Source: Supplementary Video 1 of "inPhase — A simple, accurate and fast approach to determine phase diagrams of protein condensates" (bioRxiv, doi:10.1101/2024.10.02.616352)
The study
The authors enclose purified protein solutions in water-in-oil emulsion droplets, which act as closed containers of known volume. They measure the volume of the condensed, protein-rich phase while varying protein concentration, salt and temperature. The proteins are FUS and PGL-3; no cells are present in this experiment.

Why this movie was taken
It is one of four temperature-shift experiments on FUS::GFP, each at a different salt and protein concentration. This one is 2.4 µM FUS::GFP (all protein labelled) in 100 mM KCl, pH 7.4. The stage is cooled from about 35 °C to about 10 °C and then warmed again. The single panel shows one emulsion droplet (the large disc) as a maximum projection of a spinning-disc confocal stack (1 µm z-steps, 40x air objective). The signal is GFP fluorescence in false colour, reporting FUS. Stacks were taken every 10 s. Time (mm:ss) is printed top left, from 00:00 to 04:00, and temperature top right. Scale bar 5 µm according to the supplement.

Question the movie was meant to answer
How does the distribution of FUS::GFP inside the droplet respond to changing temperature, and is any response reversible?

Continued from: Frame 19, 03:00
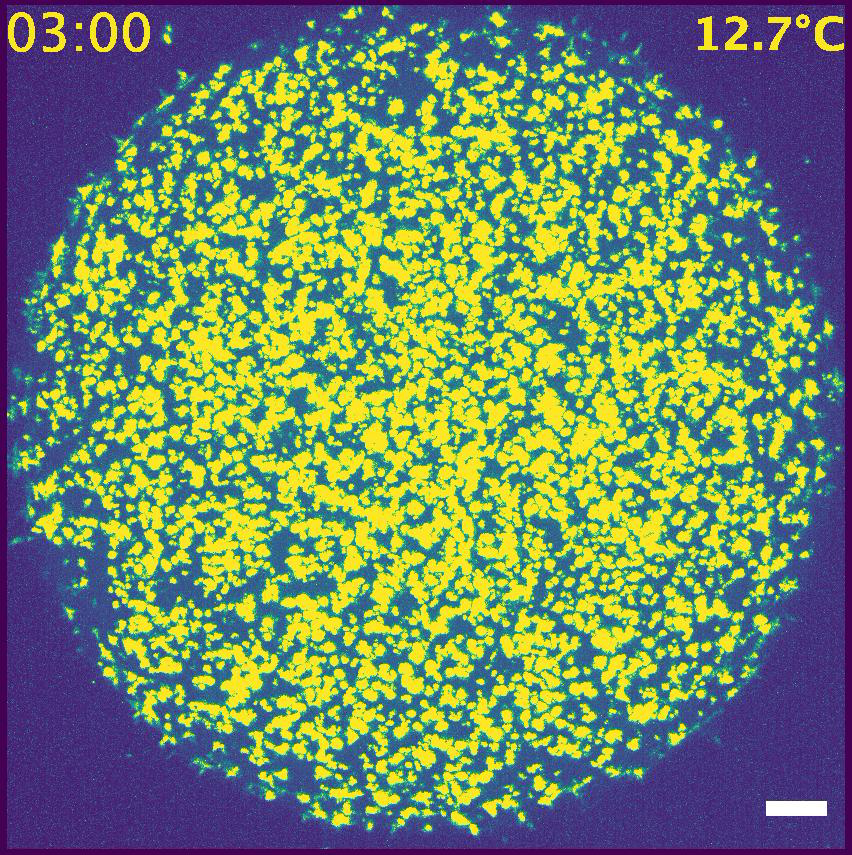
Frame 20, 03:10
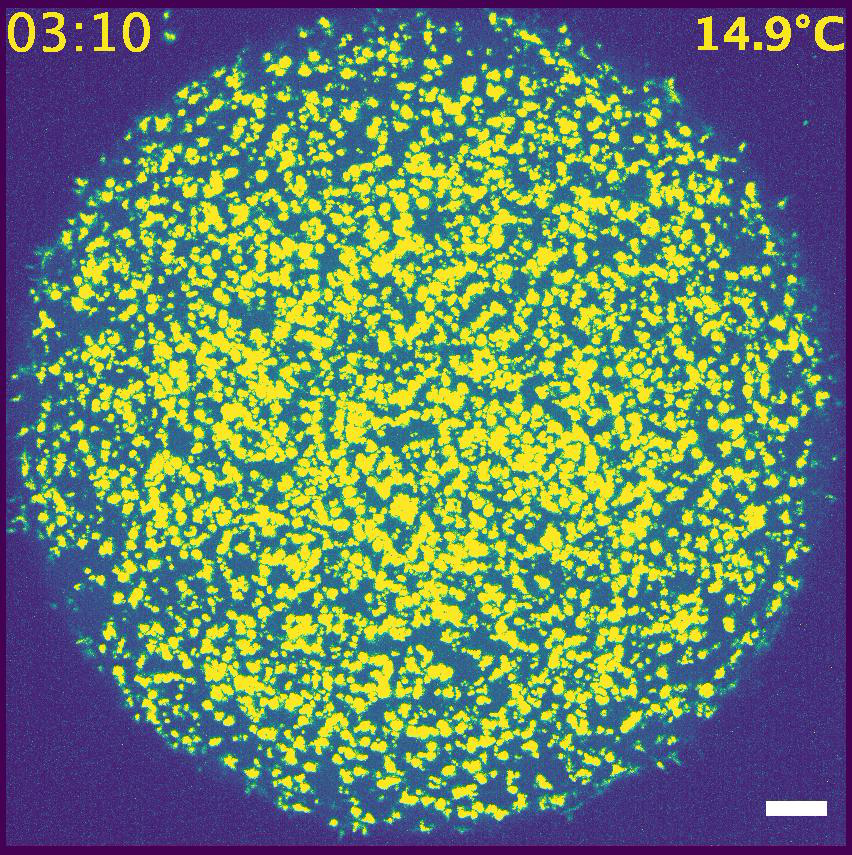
FUS continues to leave the condensates, and faster: warming to 14.9 °C raises its saturation concentration, so the dense phase gives more protein back to the surrounding pool. Gaps have widened across most of the droplet, not just in the patches seen 10 s ago, and many condensates look smaller or stand apart, with more tiny bodies between them. Fusion could also open gaps, but it should leave larger bodies, and no general enlargement is visible. Bleaching could shrink apparent outlines, yet the FUS signal in the gaps is now slightly brighter, even though warming should make each GFP dimmer, which fits release.

The loss is partial: condensates remain abundant out to the rim and still cover nearly half of the projected droplet. Each probably shrinks as FUS leaves its surface, and the smallest should vanish first, but the pattern has reshuffled again, so no individual can be followed. Paired with the brighter pool, the loss is now firm evidence of partial reversibility, not yet proof that it is complete.

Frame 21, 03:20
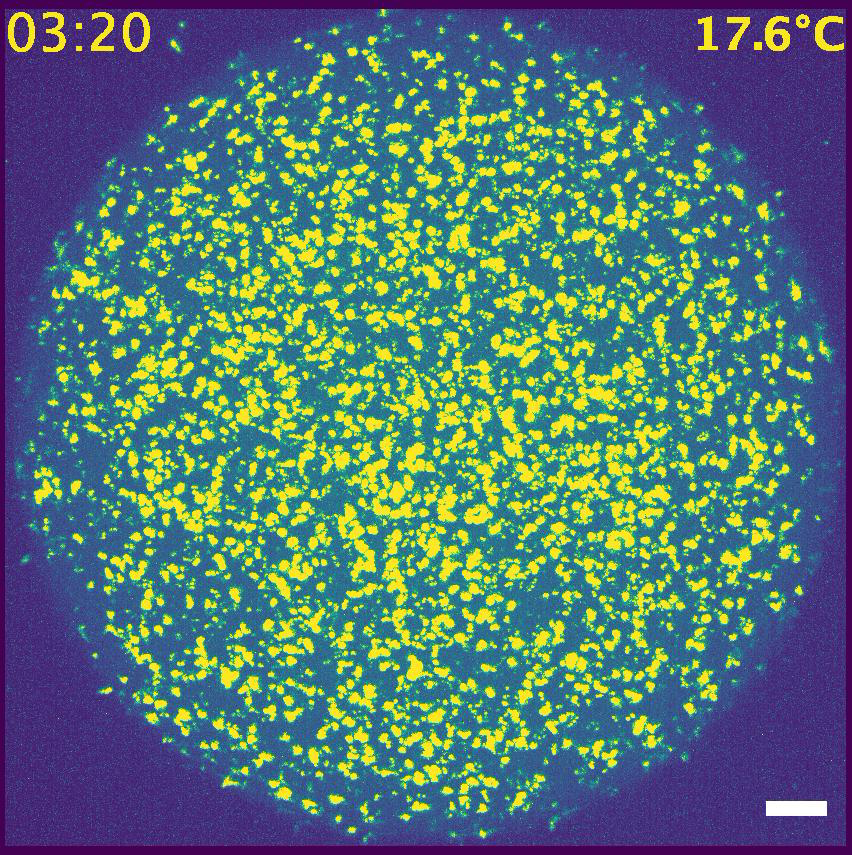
FUS is now leaving the condensates clearly, because warming by 2.7 °C has raised the saturation concentration and made the dilute phase able to hold more protein. Condensates cover about a third of the projected droplet, down from nearly half, crowded clumps have broken into smaller, separate bodies, and many tiny ones lie between them. The FUS signal in the gaps is brighter again, and a faint haze of dissolved protein shows near the rim. Blurred light from shrinking condensates should fall, and GFP probably emits less when warmer, so this brightening favours release over bleaching and strengthens the last note's reading.

The tiny bodies are probably shrinking condensates, although moving ones caught in several slices could look the same. With so many sources, diffusion should refill the dilute pool in about a second, so warming probably sets the pace.

Condensates cover about six times more of the droplet than at 18.5 °C on cooling, and slightly more than at 15.7 °C, although the solution is now warmer than in the latter case. The state therefore depends on direction. Nucleation delay on cooling, slow dissolution now, or sample temperature trailing the stage could explain this.

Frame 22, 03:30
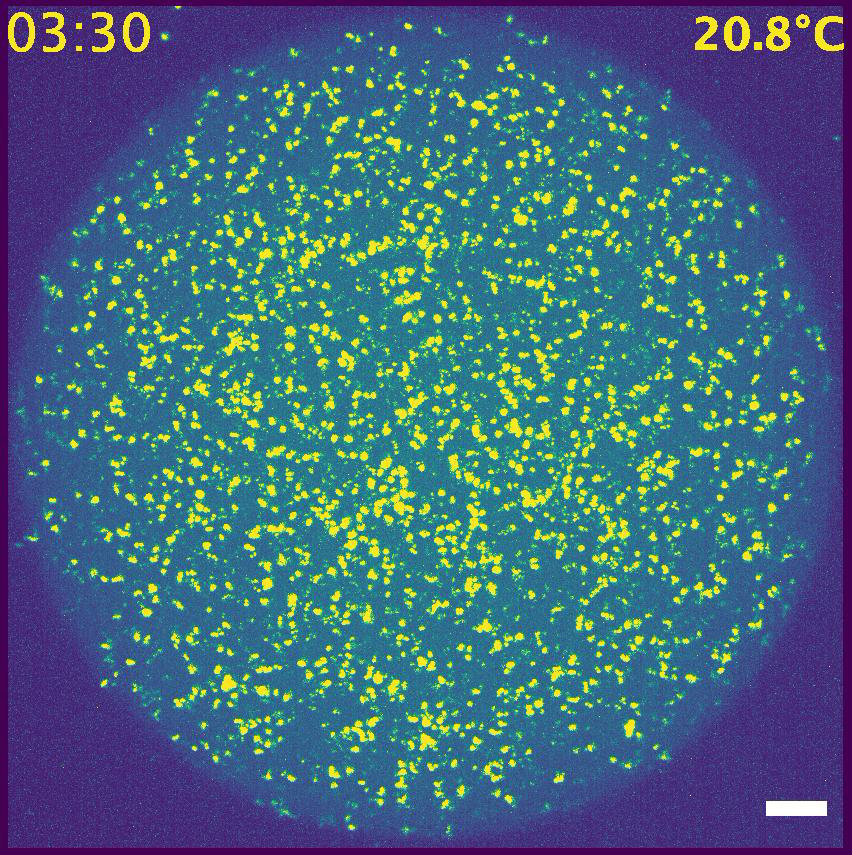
FUS is dissolving at least as fast as in the last interval, because warming by 3.2 °C, to 20.8 °C, weakens FUS–FUS contacts and lets the dilute phase hold more protein. Across the whole droplet, condensates are smaller and better separated, and their coverage has halved to about one sixth of the projected area. Separate bodies are not yet fewer: broad clumps have come apart into more than a thousand distinguishable ones. The FUS signal between them is slightly brighter again, despite the probable dimming of GFP with warmth, and an even haze now fills the droplet out to its rim. Shrinking bodies paired with a brighter surrounding pool is what release in a sealed volume predicts; neither fusion nor bleaching would give both.

Many faint specks lie among the brighter bodies. They are probably condensates close to vanishing, though motion between slices could also produce some.

Condensates still cover nearly three times more of the droplet than at 18.5 °C on cooling, although the solution is now warmer, so the dependence on direction persists. Nucleation delay on cooling, slow dissolution, or sample temperature trailing the stage remain possible.

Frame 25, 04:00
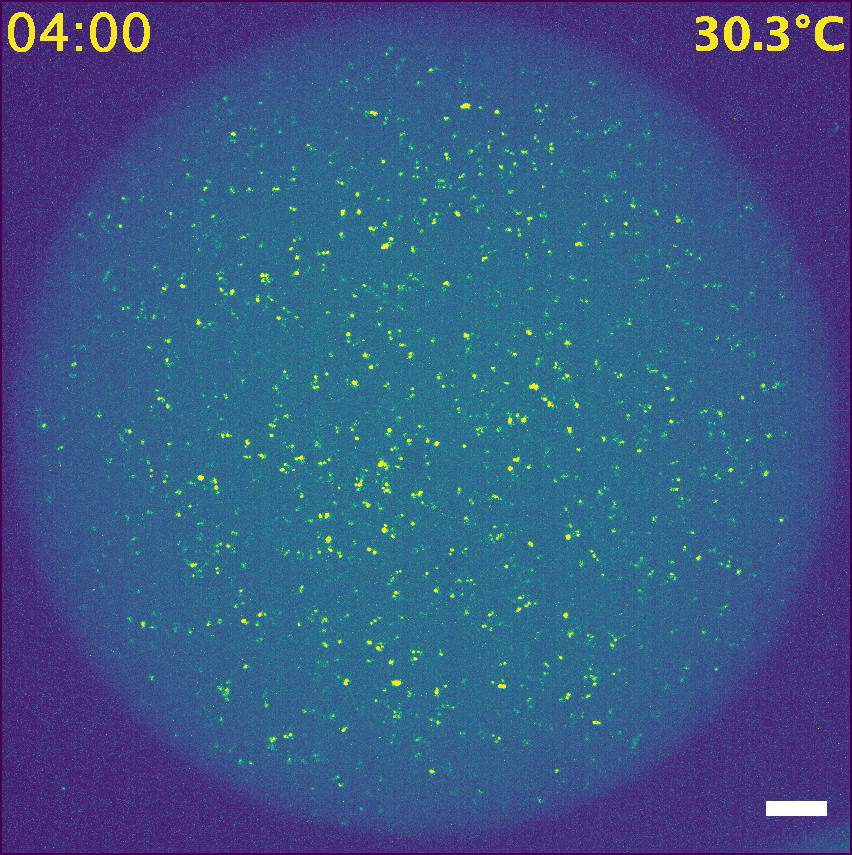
FUS has largely returned to a single dissolved phase, because warming to 30.3 °C raises its saturation concentration close to the 2.4 µM total. Condensates become smaller, dimmer and fewer in each 10 s step, through 24.4 and 27.8 °C, and the remaining ones are mostly isolated specks that together cover about 1% of the projected droplet. The dilute FUS forms a smooth haze out to the rim. The haze is now slightly dimmer than at 20.8 °C, probably because GFP emits less when warm, but it matches the haze at the same temperatures on cooling to within a few percent, so nearly all of the protein is back in solution.

Phase separation is therefore substantially reversible, and most condensates did not harden into a lasting aggregate. It is not shown to be complete: hundreds of specks remain, against about ten at 28.7 °C on cooling. They could be dissolving late, since release slows as surfaces shrink and the dilute phase nears saturation, or some may be persistent clusters. A sample much colder than the stage reading should make the haze brighter than on cooling, which it is not, so thermal lag is a less likely cause. Nucleation delay on cooling probably widens the difference.

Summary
FUS molecules attract one another through many weak contacts, which cooling makes strong enough to outweigh mixing entropy. At 34.9 °C (00:00), 2.4 µM FUS::GFP was almost entirely dissolved. Many small condensates were visible by 22.2 °C and hundreds by 18.5 °C (01:30), throughout the droplet. By 01:50 they crowded it, while the FUS signal between them dimmed, as expected when a sealed pool supplies the dense phase. Because GFP appears to shine more in the cold, the drop in dissolved FUS was larger than it looks, probably by a third or more at 10 °C. From about 02:10 to 02:40, near 10 °C, the population looked almost steady although individual bodies kept rearranging, so the phases were probably near balance.

Warming raised the saturation concentration again. Loss was detectable by 12.7 °C (03:00) and fastest between 14.9 and 20.8 °C (03:10–03:30), where shrinking condensates accompanied a brighter surrounding pool. By 30.3 °C (04:00) most FUS had redissolved, leaving hundreds of specks. Their number fell further until the stage reached 34.9 °C (04:30), then stopped falling: more than a hundred persisted, no dimmer, through nearly two minutes at 35 °C, to 06:20. Signal saturation and overlap in the projection prevent condensate volume from being read from these images.

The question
FUS::GFP condenses on cooling and almost all of it redissolves on warming, so its phase separation here is largely, but not completely, reversible. The movie answers the first part clearly: compare the nearly uniform droplet at 00:00 with the crowded one at 02:00–02:30. For reversibility, brightening of the dilute pool at 03:10–03:30 shows return toward one phase, and the haze at 35 °C ends within about 2% of its starting brightness. Yet a droplet that began with only a few specks ends with more than a hundred at the same temperature. This is one droplet and one cycle, and the fast ramp means that onset temperatures are not equilibrium boundaries. The study's droplets with more salt and more protein show the same cycle; those at 200 and 300 mM KCl clear almost completely by 35 °C, while the one at 150 mM also keeps specks.

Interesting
1. FUS followed different paths on cooling and warming: condensates covered about 6% of the projected droplet at 18.5 °C going down, but 16% at 20.8 °C coming up. I am confident of the difference, not its cause. Nucleation delay and slow dissolution are likely contributors. Large thermal lag is unlikely, because the dissolved GFP signal at a given temperature above about 28 °C is nearly the same in both directions. Slower ramps with holds at 15, 20 and 25 °C would separate the causes.

2. More than a hundred specks outlasted nearly two minutes at 35 °C without shrinking. This argues against merely late dissolution and for a small, less soluble FUS fraction, though clusters that relax very slowly are possible. FUS is known to form clusters below saturation (PMC11116469), and its droplets develop a solid surface over days to months (PMC11288893), so hardening within minutes would be fast. Confidence that they persist is high; confidence in their nature is low. A longer hold at 35–40 °C, added salt, and FRAP of the specks would test it. At least one speck was present from the start and brightened on cooling, so filtering the protein first and repeating cycles would test whether old clusters seed new ones.

3. Mobile condensates showed no clear coarsening for about half a minute near 10 °C, whereas in the 300 mM KCl droplet bodies became fewer and the gaps widened at that temperature. Low salt may leave more charge repulsion or stiffer condensates, but protein concentration differs too. Confidence is low to moderate, because overlap hides mergers. Fast single-plane tracking, optical-tweezer fusion and FRAP at 10 °C would test this.

